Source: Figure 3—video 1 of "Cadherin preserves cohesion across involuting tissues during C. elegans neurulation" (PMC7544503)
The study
The authors use live imaging, cell tracking and an hmr-1 loss-of-function mutant to study how head neurons move from the outside of the embryo to the inside, over about the hour between the neurons' last divisions and first axon outgrowth. In the same period the pharynx, at the centre of the head, retracts into a bulb. They ask what part the cell adhesion protein HMR-1 (cadherin) plays.

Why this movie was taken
It is part of the description of where HMR-1 is found in embryos without the hmr-1 mutation. Green is HMR-1::GFP (reporter xnIs96), the only marker shown. Single panel. The caption cites Figure 3e, but the matching time series appears to be Figure 3b, an anterior (head-on) view from before to after pharynx retraction. Uncompressed embryos were imaged as 36 slices 2 µm apart; GFP was probably taken every 2–5 min, but the interval for this movie is not stated. No clock is visible in the frames checked. The caption gives a 10 µm scale bar, but none is visible in those frames.

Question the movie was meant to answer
Where in the head is HMR-1::GFP found, and does its distribution or brightness change over time?

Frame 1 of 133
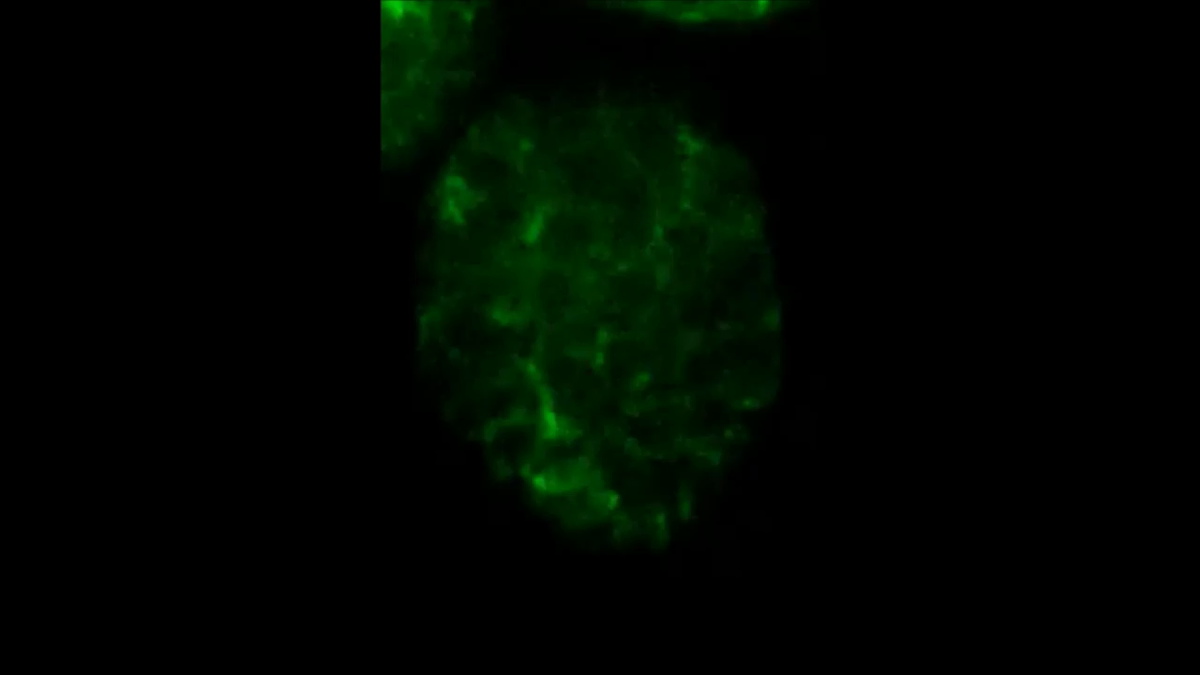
The embryonic head is a packed ball of neuronal precursors, pharyngeal cells and skin cells, viewed here end-on with the future pharynx at its centre. HMR-1, the worm's classical cadherin, spans the plasma membrane and binds HMR-1 on the neighbouring cell. From other work, the catenins HMP-2 and HMP-1 couple it to actin inside, so a contact can both hold and transmit pull. Where HMR-1::GFP concentrates therefore marks where cells could grip one another as neurons move inward and the pharynx retracts into a bulb. The movie follows that distribution over time; it does not measure force.

At the start, the head cells hold HMR-1 at scattered contacts, with no ring or single focus around the centre. Short bright stretches and small spots lie along cell borders and are separated by dim cell bodies, while a diffuse haze probably combines membrane seen face-on, internal protein and out-of-focus light. The strongest accumulation forms a branching line and nearby patch toward the narrower edge of the head, probably where several cells meet, though their identities cannot be read from this marker alone. The cells thus appear joined by uneven, local adhesions, probably before pharynx retraction. Parts of neighbouring embryos also express the reporter.

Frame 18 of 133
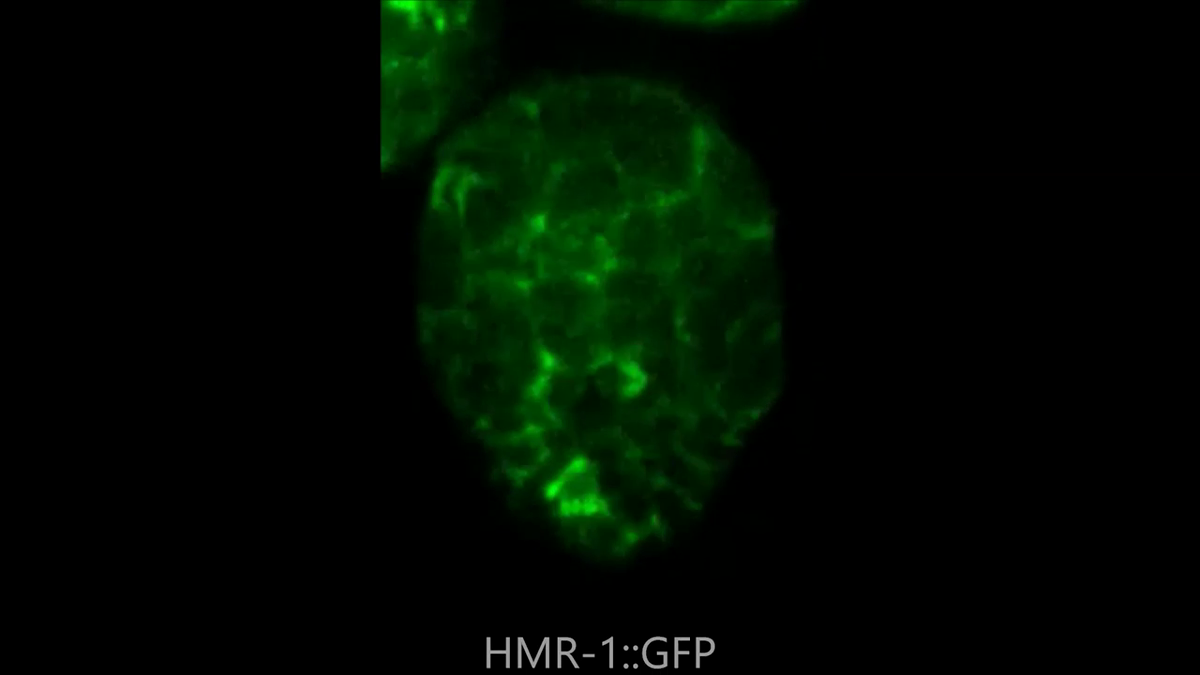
The head cells brighten all over as they rearrange a few strong HMR-1 contacts. Cell bodies gain about half their starting signal and the brightest contacts about 70%, so most of the rise is general and only part is extra HMR-1 at contacts. Near the narrow edge, the diffuse patch resolves into a group of cells with intense borders, one straight and one beaded. The beads probably mark separate cadherin clusters or closely spaced junctions where several narrow cell ends meet.

The long contact beside this group first straightens, then kinks and breaks into shorter segments, as expected if neighbours change position along a shared border. Across from it, a faint contact brightens into a short streak and then a curved one, partly enclosing a small dim profile. Smaller bright spots also appear at cell corners in the centre, but no continuous ring has formed.

New HMR-1 synthesis could explain the general rise, with clustering added at contacts. A neighbouring embryo brightens by a similar factor, so the display could also contribute. Cells moving through the imaged plane could change single contacts, so this marker alone cannot show pulling or inward movement.

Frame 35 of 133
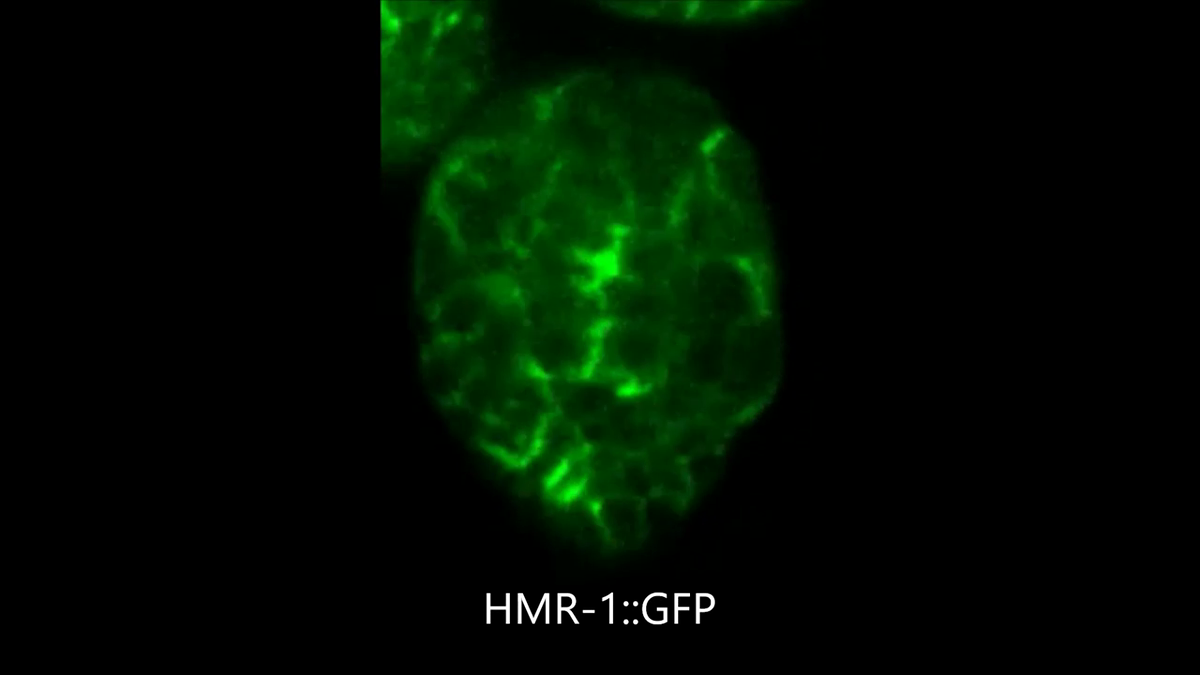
Cells at the centre of the head are concentrating HMR-1 where they meet, building the first strong central focus. Scattered corner spots there become short transverse contacts, which brighten toward the midline and then compact into a branched, star-shaped patch. A second contact grows along the midline toward the narrow edge, while the curved contact beside it shrinks to a short bar. In other work, pharyngeal precursors move junction proteins to the surfaces facing the future lumen as they polarise, so this may be that process. Without a pharyngeal marker, converging cell tips of another type remain possible.

Near the narrow edge, the beaded border smooths out as the bright group becomes a small ring and then two close, parallel stripes. The cell or cells between these borders have probably narrowed, though a different depth of the same cells could look similar. Nearby fragments also join into a continuous V-shaped border. Adhesion is thus becoming concentrated locally, with no sign yet of pharynx retraction.

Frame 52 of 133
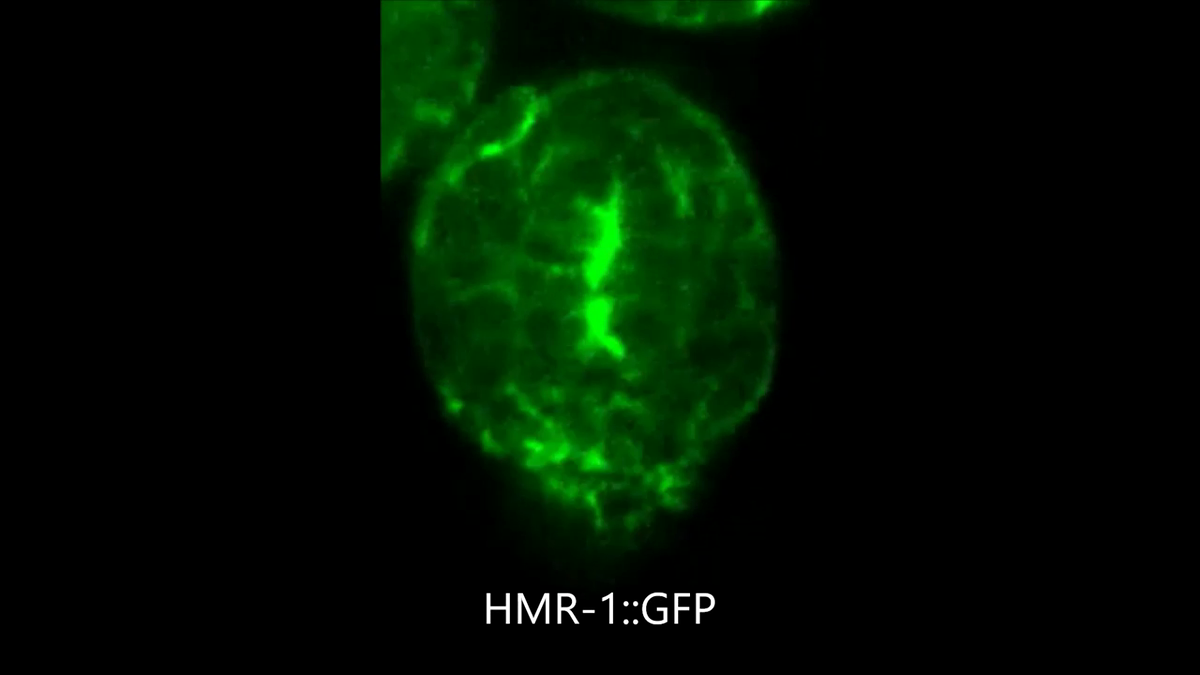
Cells in the centre of the head are assembling their separate HMR-1 contacts into one midline adhesion zone. The star-shaped patch compacts into an oblique bar, then lengthens and thickens. Next to it, the second midline contact joins the short side bar, briefly curving around a dim cell before this arm shortens. The two bright segments now lie almost end to end. Faint borders run from them between dim cells on both sides. In other work, pharyngeal precursors form a double plate, left and right, and polarise at the junction between the plates, the future apical surfaces (PMC3764189). The match strengthens the pharyngeal reading, although identity remains inferred.

Near the narrow edge, the parallel stripes and V-shaped border break up into irregular clusters, so those cells are probably exchanging neighbours or moving through the imaged plane. A thin, nearly continuous HMR-1 outline also appears around much of the head; it may belong to surface cells or reflect a changed depth. A head-on view should show a retracting pharynx as a midline zone that gets shorter and broader. This zone is still growing along the midline, so retraction has not begun to show.

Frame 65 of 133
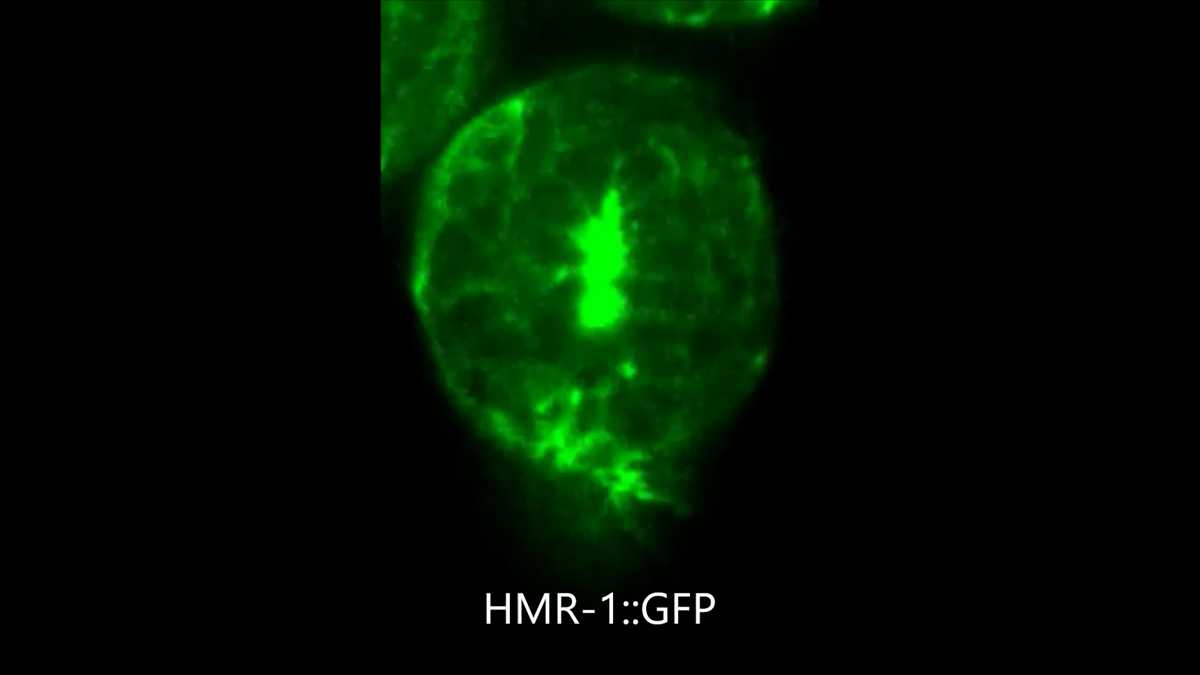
The central cells, probably pharyngeal precursors, have joined their two midline adhesion zones into one, and the fused zone is starting to shorten. The gap between the segments closes first and the angled end arm is absorbed. The bar then loses about a tenth of its length and becomes nearly twice as wide, mostly by drawing back at the end that faces the narrow edge. This fits cells in two facing plates adding HMR-1 at their apical surfaces while those surfaces draw together around the future lumen. Apical constriction does this in the pharyngeal double plate in other work (PMC3764189). It could also be the first sign of retraction in this view, although a different depth through the same junctions could thicken the bar. The signal is clipped, so further enrichment cannot be judged. Short spikes and faint lines radiate from the bar, probably the side borders of wedge-shaped cells converging there.

Near the narrow edge, the scattered clusters link into a branched mesh with star-shaped nodes, so those cells keep a separate adhesive site while rearranging. On one flank, the curved contact gives way to a small mesh and then a brighter line along the head surface, possibly skin or outer neuronal cells.

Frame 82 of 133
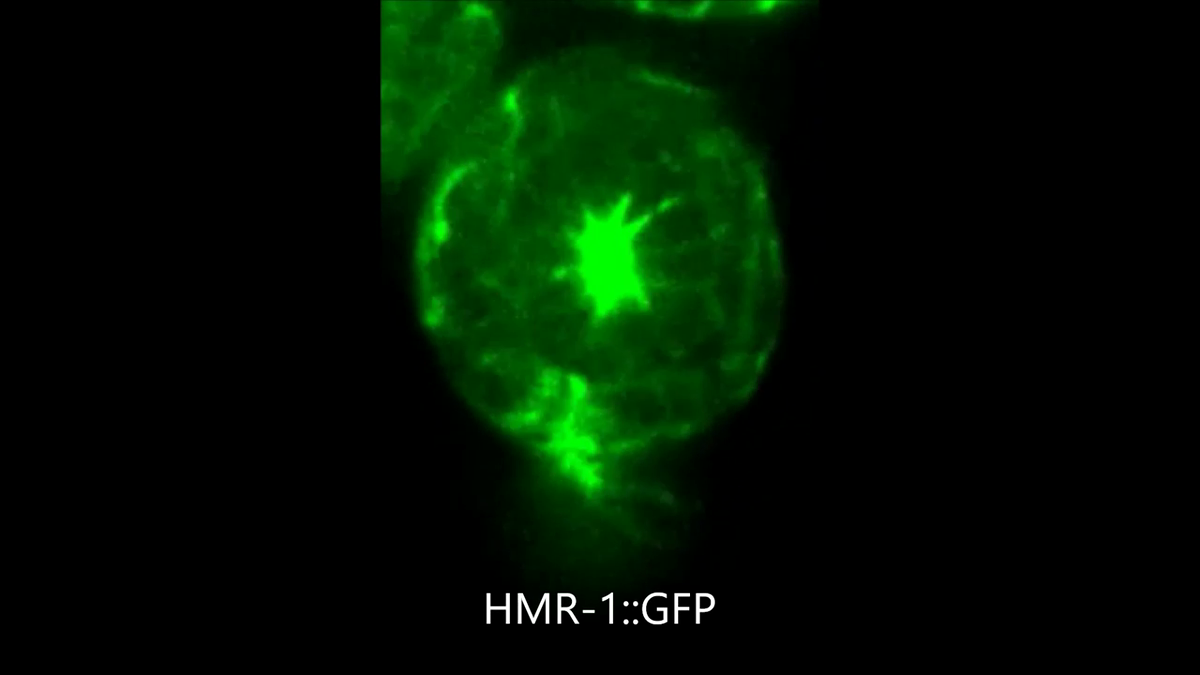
The central cells, probably pharyngeal precursors, are reshaping their shared adhesion zone from a bar into a compact star. The waist between the two former segments disappears. The zone shortens by about a seventh along the midline and widens by nearly half, growing pointed corners. This suggests a shift from two facing plates toward a rosette of wedge-shaped cells around a future lumen. Its end facing the narrow edge draws back while the opposite end hardly moves, as expected if the pharynx is retracting from its ventral side and that edge is ventral. Apical constriction could drive the change, though a different depth through the same junctions could look similar, and the clipped signal hides any further HMR-1 gain. One thin arm lengthens outward from the star, probably a side border that is enriching HMR-1 or turning into the imaged plane.

Near the narrow edge, cells draw their open mesh and star-shaped nodes into one dense cluster that narrows toward the midline to about half its former spread. A new HMR-1 border runs inward from one flank and meets this cluster. Outside it, faint cell borders fan out from the cluster tip. The inner border may be the front of a skin sheet closing over these cells, which are probably neuroblasts. On the other flank, the surface line breaks into a spot and a separate arc.

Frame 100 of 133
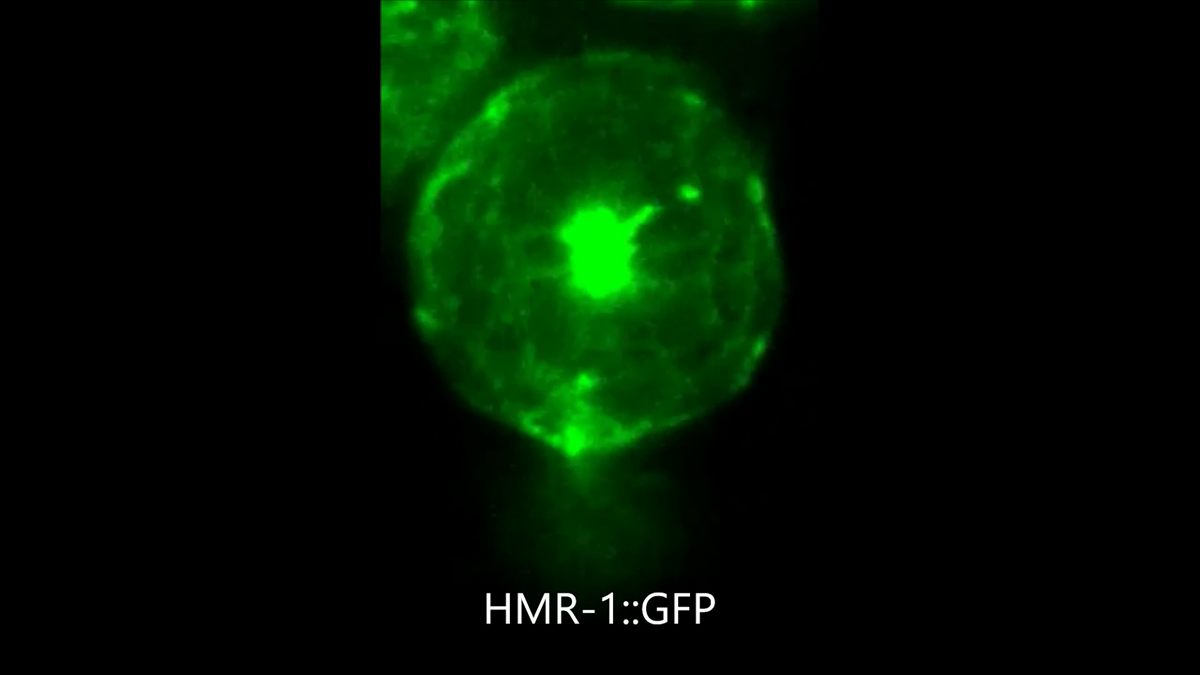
The central cells, probably pharyngeal precursors, are rounding their shared adhesion zone. The star loses about another fifth of its length along the midline and most of its pointed corners, leaving a compact mass flanked by faint radial borders. Since the two segments fused, the zone has shortened by over a third, about three quarters of this at the end facing the narrow edge. That is the in-plane change expected as the pharynx becomes a bulb, with apical surfaces drawing together around the future lumen. Clipping hides the individual junctions, and a shift in depth could add to the change.

One radial contact keeps remodelling. It separates from the mass, rejoins it as a curved line, then splits into a short arm and a bright outer spot. HMR-1 is probably clustering where cell tips meet there, or the border is tilting through the imaged plane.

At the narrow edge, the dense cluster thins to a strand, then to a small patch at the head margin with a spot just inside. HMR-1 borders from both flanks now meet at this patch, while the faint borders outside them fade and the edge is drawn inward. Skin cells may be closing over the cells there, or those cells have left this plane. Surface cells outline the head more completely, with brighter spots perhaps marking skin-cell junctions.

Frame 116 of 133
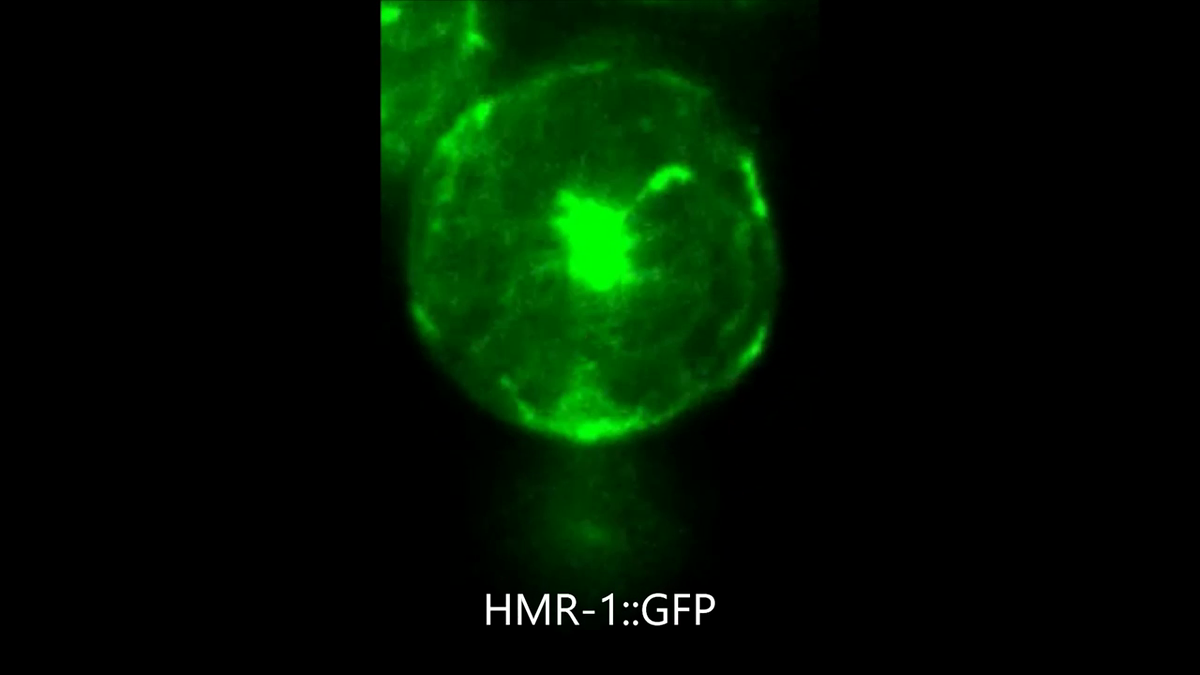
The central cells, probably pharyngeal precursors, stop shortening their adhesion zone while remodelling the contacts that feed into it. Its length along the midline holds or rises slightly, so the in-plane shortening has paused. Short side borders sharpen on one flank, then merge back into the mass, leaving it angular again, so the rounding noted earlier was not a steady trend.

The radial contact changes most. Its arm becomes beaded and lengthens as the outer spot disappears, giving one thick, continuous border; the inner part then thins to a thread and HMR-1 collects in a curved outer segment. Cadherin may be shifting along a stretched border, or cells may be turning through the imaged plane. This could be a junction between central cells and neighbouring neurons or arcade cells, but the marker cannot identify them.

At the narrow edge, the pointed patch spreads into a band along the margin and the inner spot fades. The point itself flattens into a smooth curve, drawn inward, and no cell borders remain outside it, as expected if a skin sheet has closed there. Surface cells elsewhere gather HMR-1 into longer, separate segments, perhaps skin junctions aligning as the head rounds.

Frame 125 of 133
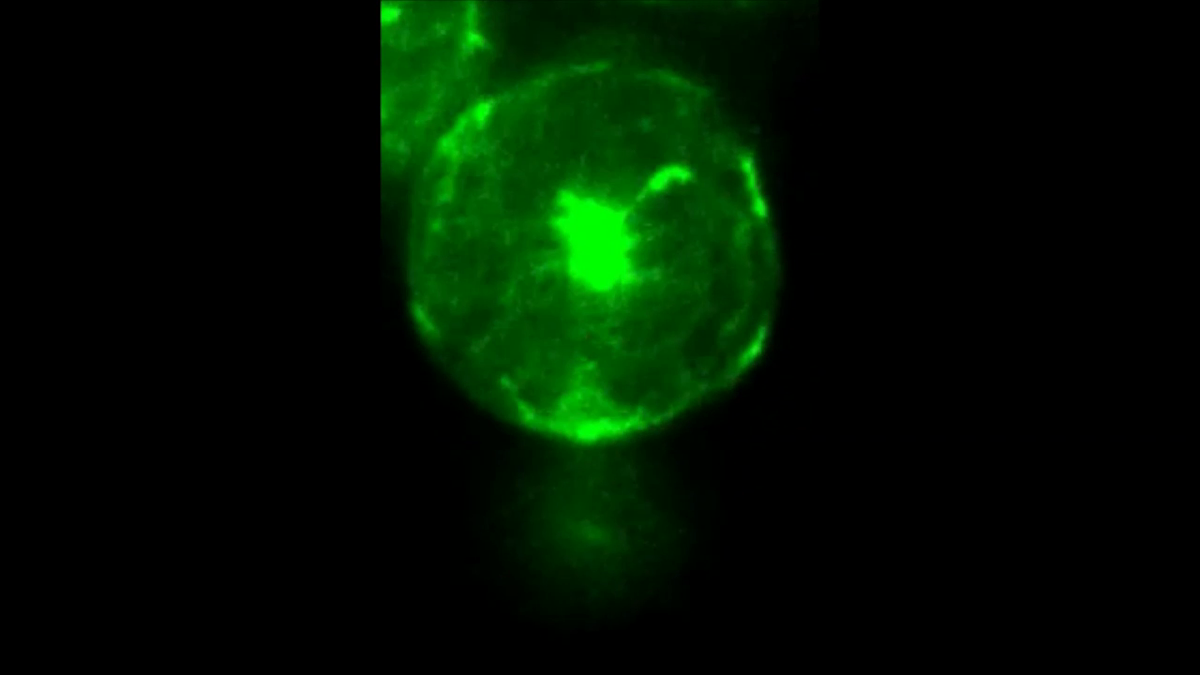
The head cells show no change over this interval. The central focus, the curved radial contact, the band at the narrow edge and the surface segments all match down to fine speckle, which living junctions would not do. The movie is holding its last image, which first appeared at frame 112, so this stillness is not evidence that the adhesions have stabilised.

In this final state, HMR-1 is most concentrated where the central cells meet, probably the pharyngeal precursors' apical surfaces, with weaker, discontinuous enrichment among surface cells and little along most contacts between them. Compared with the scattered contacts at the start, cadherin has become strongly focused at the centre. The focus is a compact mass instead of the long midline bar seen around frame 57, which fits a pharynx that has retracted into a bulb. The part of retraction that runs along the line of sight cannot be seen here.

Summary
HMR-1 joins neighbouring cells and, from other work, links their contacts to actin through catenins. Where it concentrates, cells could grip or pull on one another. The 133 frames hold 27 separate images, each shown for about four frames; the recording interval is unstated.

At frame 1, head cells hold HMR-1 at weak, scattered contacts. By frame 35, the central cells, probably pharyngeal precursors, have built a star-shaped patch and a second midline contact. These fuse by frame 57 into one bar between facing cells. From 57 to 100 the bar loses over a third of its length and becomes more than twice as wide, mostly by drawing back from the narrow edge. The study's model embryo, viewed from the front, shows the pharynx shortening from its ventral side and broadening in the same way. The change therefore probably reflects retraction and apical surfaces drawing together, although depth could contribute.

Near the narrow edge, probably ventral, cells gather a mesh into a dense midline cluster. Borders from both flanks meet there, the cells outside drop from view, and the edge flattens into a smooth band. From frame 112 the movie holds its last image.

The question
The movie answers most of this. HMR-1::GFP is found at contacts throughout the head, but becomes most concentrated at the centre, with weaker enrichment at the surface and narrow edge. Its distribution clearly changes: scattered at frame 1, two midline contacts at 35, one bar at 57, compact at 100 and 112. Brightness rises too. Cell bodies more than double by frame 65 and the central region triples, so the centre gains beyond the general rise; later gain there is hidden by clipping. A neighbouring embryo also about doubles by frame 65, so display or general expression may contribute.

Cell identities, exact membrane position and retraction along the line of sight cannot be established. Nor does the movie show whether HMR-1 is needed for neuron movement.

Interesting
1. One radial contact becomes strongly enriched on a single side, splitting, rejoining and curving between frames 78 and 112, with no matching partner. It could be a left-right difference in adhesion, or a tilted embryo showing one of a pair. Amphid dendrite tips, which are paired, carry HMR-1 in other work (PMC6400498). I am unsure. Full image stacks with amphid and arcade-cell markers would separate these.

2. At the narrow edge, borders from the flanks meet at the cluster (frames 70 to 100) as the fan of cells outside fades. Skin may be closing over neuroblasts, using their dense HMR-1 cluster as an attachment site. I have moderate confidence in the closure and little in the attachment. An epidermal junction marker such as AJM-1, imaged with HMR-1, would test the first; removing HMR-1 from neuroblasts alone would test the second.

3. The central zone forms from two segments that fuse before compacting, so polarised contacts may start separately and merge. Shortening begins right after fusion, so a continuous zone may be needed to transmit pull. I am fairly confident of the sequence in this view, less so of its mechanism. PAR-6 and myosin imaging with a pharyngeal marker, at unsaturated exposure, could test it; laser cuts would test tension.

